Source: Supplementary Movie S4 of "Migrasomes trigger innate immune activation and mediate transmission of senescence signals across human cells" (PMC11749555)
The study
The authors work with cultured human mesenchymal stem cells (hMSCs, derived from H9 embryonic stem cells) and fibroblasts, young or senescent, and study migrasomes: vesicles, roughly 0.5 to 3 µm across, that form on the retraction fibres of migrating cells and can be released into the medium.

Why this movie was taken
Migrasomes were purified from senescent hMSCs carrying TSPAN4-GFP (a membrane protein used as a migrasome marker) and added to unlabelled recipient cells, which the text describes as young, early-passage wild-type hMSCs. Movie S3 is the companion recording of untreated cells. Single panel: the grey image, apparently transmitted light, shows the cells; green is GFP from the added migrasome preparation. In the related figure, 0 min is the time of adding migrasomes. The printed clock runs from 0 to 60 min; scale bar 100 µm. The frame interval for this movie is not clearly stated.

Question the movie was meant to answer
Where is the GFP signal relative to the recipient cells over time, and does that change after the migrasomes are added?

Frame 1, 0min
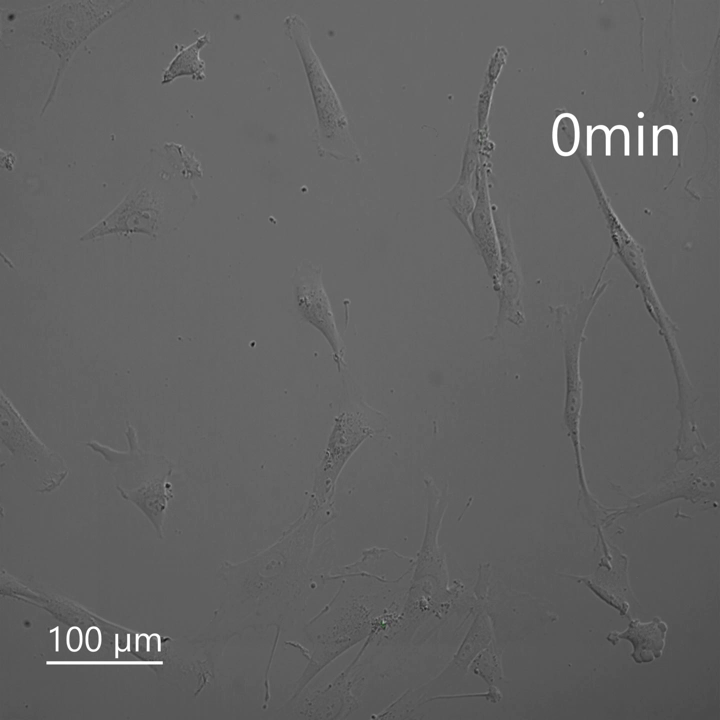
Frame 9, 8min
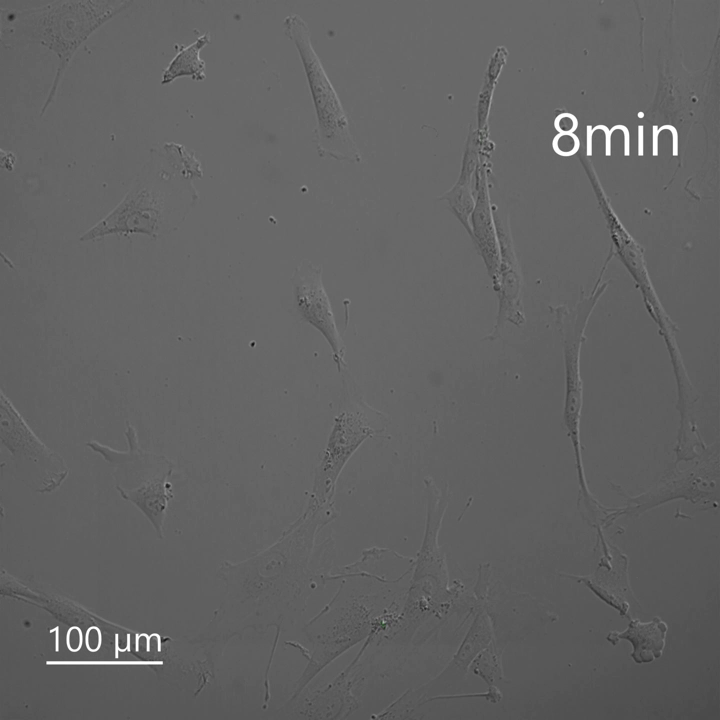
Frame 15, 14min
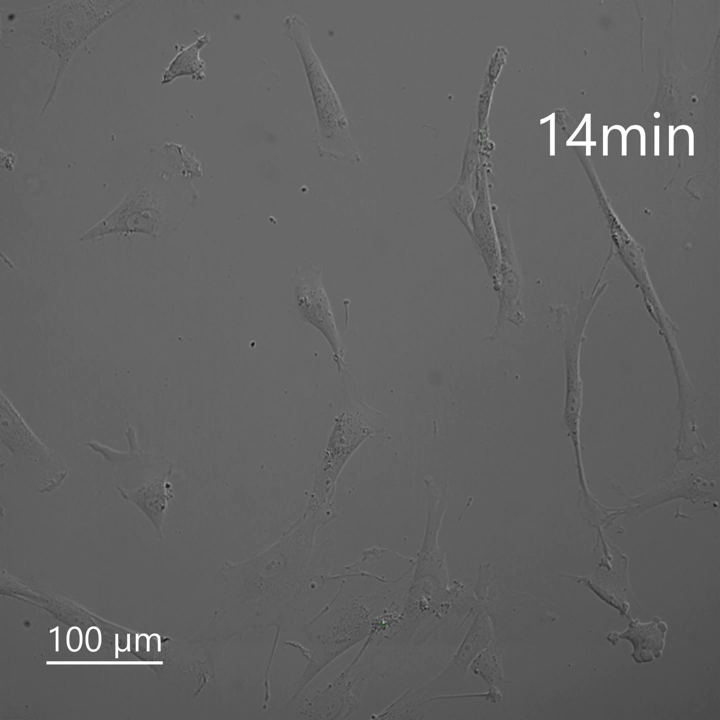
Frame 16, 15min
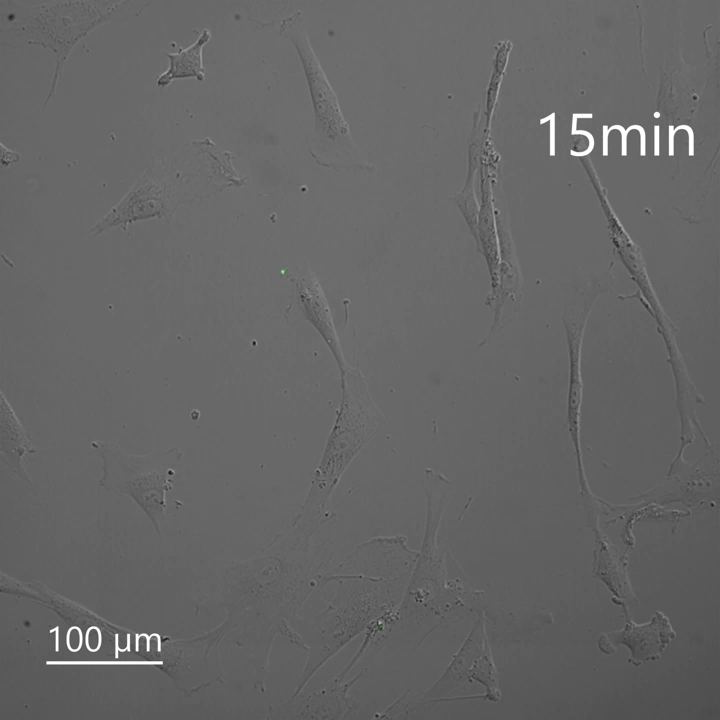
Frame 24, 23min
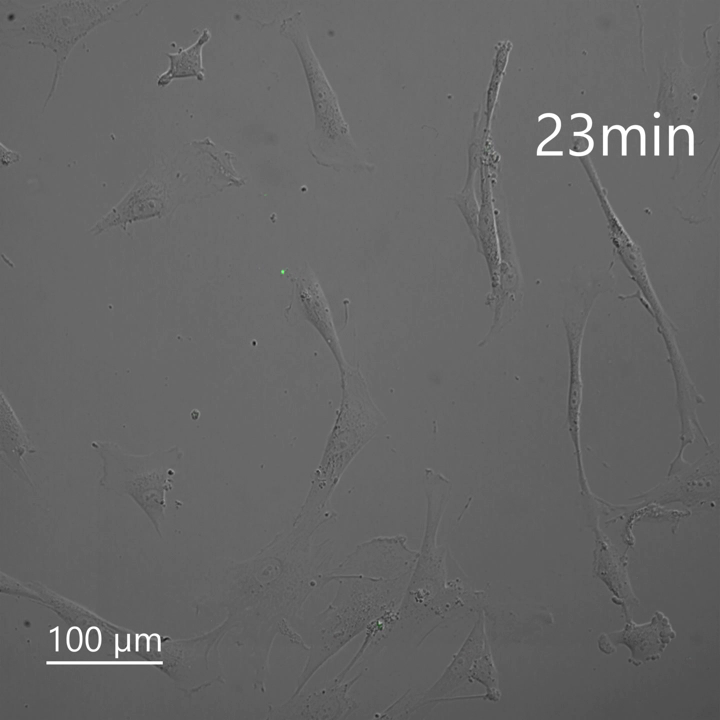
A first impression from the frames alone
A short side arm grows from the spindle cell's flank, meets the neighbour's process, then is withdrawn. Seen: at 0 min there is only a dark slit with a bright edge along the flank. At 15 min a hooked arm, roughly 40 µm long, sticks out toward the neighbour. At 30 min it is a tapered body with a dark inclusion, its far end close to or touching the neighbour's process. At 46 min a fine strand still spans the gap, and at 60 min only a dark knob remains on the flank. The notes do not mention it. Known: mesenchymal cells make branches, retraction fibres and intercellular bridges that can carry organelles. Inference: this may be a second, short-lived contact between the pair, a bridge pulled from an earlier attachment, or a small cell fragment on the larger cell. No donor signal is seen on it.

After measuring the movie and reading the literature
A thin body briefly spans two stem cells
In one pair of stem cells, a narrow body with two dark granules that already lay along one cell stretched toward the other for about half an hour and then shrank to a knob; whether it is a side branch or a stuck cell fragment cannot be settled from five images.

The test that would name this structure, whether its membrane is continuous with the cell it sits on, cannot be made here, and the nearest substitute was mixed. What follows rests on one event, in one pair of cells, in five images.

Two stem cells lie side by side with their tips together at the top. In the gap below, something stretches from the right-hand cell's flank toward the neighbour and then withdraws. The change is real: the 62 frames contain five images about 15 min apart, nearby debris moves by little over a pixel, and the structure's granules are tens of grey levels darker than a background with noise below one.

At 0 min the 'slit' is already a spindle-shaped body about 24 um long with two dark granules. At 15 min it remains on the flank and sends a process of about 19 um into the gap, making about 40 um in all. At 30 min a tapered object of about 41 um reaches to within 2-3 um of the neighbour. At 46 min its outer strand has thinned; at 60 min a 14 um knob is left and the gap is empty. The granule pair appears in five of five images, so this is one object. It lengthened in the first interval and mainly straightened in the second. Contact is possible but not shown, and no GFP is on it.

Two readings are close. A small separate body stuck to the cell is suggested by its presence before the arm, and by a blunt foot with a pale gap one or two pixels wide at 30 min. A true side branch is suggested by the early lengthening, by a base that touches the flank throughout, and by the host's dark edge fading beneath the foot at 30 and 46 min. I favour the first only slightly, 45% to 37%. Lack of a nucleus is inferred from narrow width and granules darker than nearby nucleoli, not shown.

The sequence recurs in none of three other movies. Untreated S3 has one loosely similar body at the foot of a thread; S1 has one isolated GFP body that does not move. Nothing links the event to migrasomes, and movie time 0 may precede their addition (inference).

The paper does not mention or show it. Swinging lateral twines in hMSCs, blebbisomes and nanotubes already cover its likely forms. Membrane, actin and nuclear dyes with confocal stacks every 30 s would decide.

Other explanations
1. Side branch continuous with the spindle cell, extended and withdrawn (the reader's title), 37%. For: base touches the flank in 5 of 5 stills; host edge weakens under it; length grows 0-15 min; lateral protrusions are known in hMSCs. Against: granular body precedes the arm; blunt foot with pale gap at 30 min.
2. Bridge or retraction-fibre remnant of the pair, 10%. For: tapered strand; S3 thread with a tapered base. Against: at 0 and 15 min the body is not joined to the neighbour and the 15 min process points freely into the gap.
3. Very thin nucleated third cell, 6%. For: every clear nucleus nearby shows two dark nucleoli, and the body has two spots. Against: spots darker than nucleoli, body narrow.
4. Passive debris, 2%. Against: it elongates and shortens.
Under any of these the tip may pass above or below the neighbour without contact; no z data.

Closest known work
Nearest for the branch reading: PMC7374753 (opened, passages). Elongated fibroblasts and hMSCs make lateral 'twines' that swing freely and engage neighbouring fibres. Same: side process swinging to a neighbour. Differs: suspended nanofibres, target a fibre, grown from ruffles.
Nearest for the fragment reading: PMC11906356 (opened, passages). Blebbisomes, motile nucleus-free bodies up to 20 um, from fibroblasts and cancer cells. Same: small granular body beside cells. Differs: blebbing and no nucleus proven there; here 24-41 um, elongated, no blebbing resolved, no label. PMC12540046 (opened) is commentary on it.
PMC13237313 (opened, passages): nanotubes form by protrusion or dislodgement and last minutes to hours. Same: timing. Differs: no continuity shown here.
PMC7278958 (listed, not opened).
Left as new: only the single sequence of a granular body on a cell's flank approaching a second cell and shrinking back.

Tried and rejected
Drift, noise and held frames as causes: rejected. Donor signal on the arm: none. A 40 um projecting arm at 15 min: not supported, about 19 um projects. Bridge from an older contact: body not joined at 0 and 15 min. Base test for a separate body: pale gap in 1 still, but host edge weakened under the foot in 2 stills; not decisive and partly against my reading, so lowered from 55% to 45%. S1 isolated body: does not move. Treatment effect: untestable with one event. Searches for cell fragments in MSC culture gave no direct match.

